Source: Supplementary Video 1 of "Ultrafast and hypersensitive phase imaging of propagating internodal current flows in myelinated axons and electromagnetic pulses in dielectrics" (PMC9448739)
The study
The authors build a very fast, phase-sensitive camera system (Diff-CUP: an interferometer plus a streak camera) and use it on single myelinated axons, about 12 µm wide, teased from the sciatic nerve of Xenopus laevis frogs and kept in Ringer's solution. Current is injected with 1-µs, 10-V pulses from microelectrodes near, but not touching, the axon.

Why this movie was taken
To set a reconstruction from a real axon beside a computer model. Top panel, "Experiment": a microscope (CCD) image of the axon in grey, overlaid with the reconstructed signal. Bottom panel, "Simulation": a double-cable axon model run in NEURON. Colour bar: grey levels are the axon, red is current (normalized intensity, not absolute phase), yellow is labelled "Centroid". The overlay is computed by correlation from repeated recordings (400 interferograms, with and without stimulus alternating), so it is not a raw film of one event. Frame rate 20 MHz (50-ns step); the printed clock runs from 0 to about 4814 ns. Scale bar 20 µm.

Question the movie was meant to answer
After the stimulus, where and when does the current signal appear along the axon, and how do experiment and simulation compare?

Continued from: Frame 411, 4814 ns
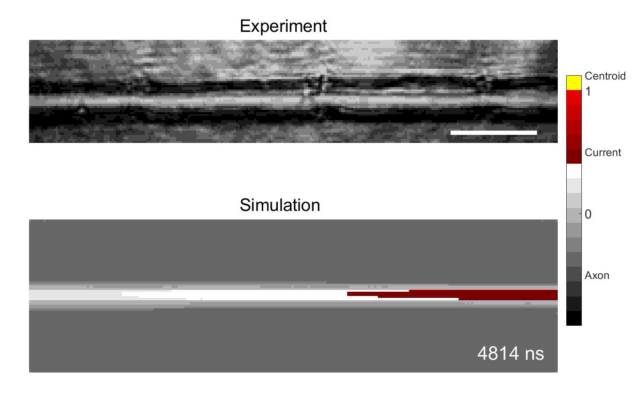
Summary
A myelinated frog axon carries current along its internode while each stretch of axolemma and myelin charges and then discharges. Sodium channels at nodes gate too slowly to shape this 4.8-µs window, so the movie probably shows passive internodal flow after the stimulus and not an action potential.

Both axons start with no displayed current. A sub-threshold rise enters both from the same end from about 0.5 µs. Current reaches the displayed range at 1057 ns in the real axon (a few points) and 1198 ns in the model; centre marks appear at 1386 and 1433 ns. By 1761 ns the real entry end is discharging, leaving a compact pulse. Its centre holds 69 m/s until it leaves the field at about 3123 ns, crossing the midway irregularity at about 2325 ns without delay. The real axon falls below threshold throughout by 3546 ns and shows no return. The model starts faster, about 165 m/s, matches the real speed at about 1.8-1.9 µs, and slows to 35 m/s by 3546 ns; its current broadens and is still draining at 4814 ns.

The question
The movie answers this partly. It clearly shows order and direction: current appears at the end opposite the scale bar, moves along the core and leaves at the other end (1057-3546 ns in the real axon). Experiment and model agree on direction and, within about 0.15 µs, on onset. They differ in course: the model runs ahead early, its lead shrinks from about 1.9 µs as it decelerates, the two are level at 2654 ns, and the real one is ahead by 2701 ns. The authors attribute the model's fast start to ions quickly accumulated by the stimulus and its slowing to attenuation of the potential difference across the membranes. Duration differs too: at 4814 ns only the model carries displayed current. Stimulus delay and absolute amplitude stay unresolved, because pulse onset is not marked and intensity is normalized.

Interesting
1. The real signal has the same symmetric time course, about 0.8 µs wide at half height, and nearly the same height above rest at every point, and moves with no measurable change of speed (1386-3123 ns), while the model slows and broadens. A passive cable would be expected to behave like the model. The overlay may therefore report arrival time well but impose one pulse shape through its correlation step. Confidence in the uniformity is high, in its cause low. Showing unprocessed phase traces at several points, and passing the simulation through the same reconstruction, would test it.

2. The pulse travels at about 69 m/s, faster than the few tens of m/s usually given for frog impulses. Five other axons in the paper's companion movie also move at constant speeds, from about 59 to 235 m/s, so fibres differ widely. Internodal flow may outpace the node-to-node average, or the stimulus field may shape the signal, since its duration resembles the 1-µs pulse. Confidence is high for the displayed speed, low for its meaning. Tests: vary pulse width, stimulate from the other end, block sodium channels with tetrodotoxin, and record a dead axon.

3. The midway irregularity crosses threshold late and drops out early (1902-2842 ns), yet its rise above rest matches its neighbours in size and timing. The dimmer image there accounts for the pattern; neither a barrier nor a weaker current is needed. Confidence is high. What the structure is remains unknown: a node, an incisure or adhering tissue. Staining sodium channels and Caspr there would identify a node.

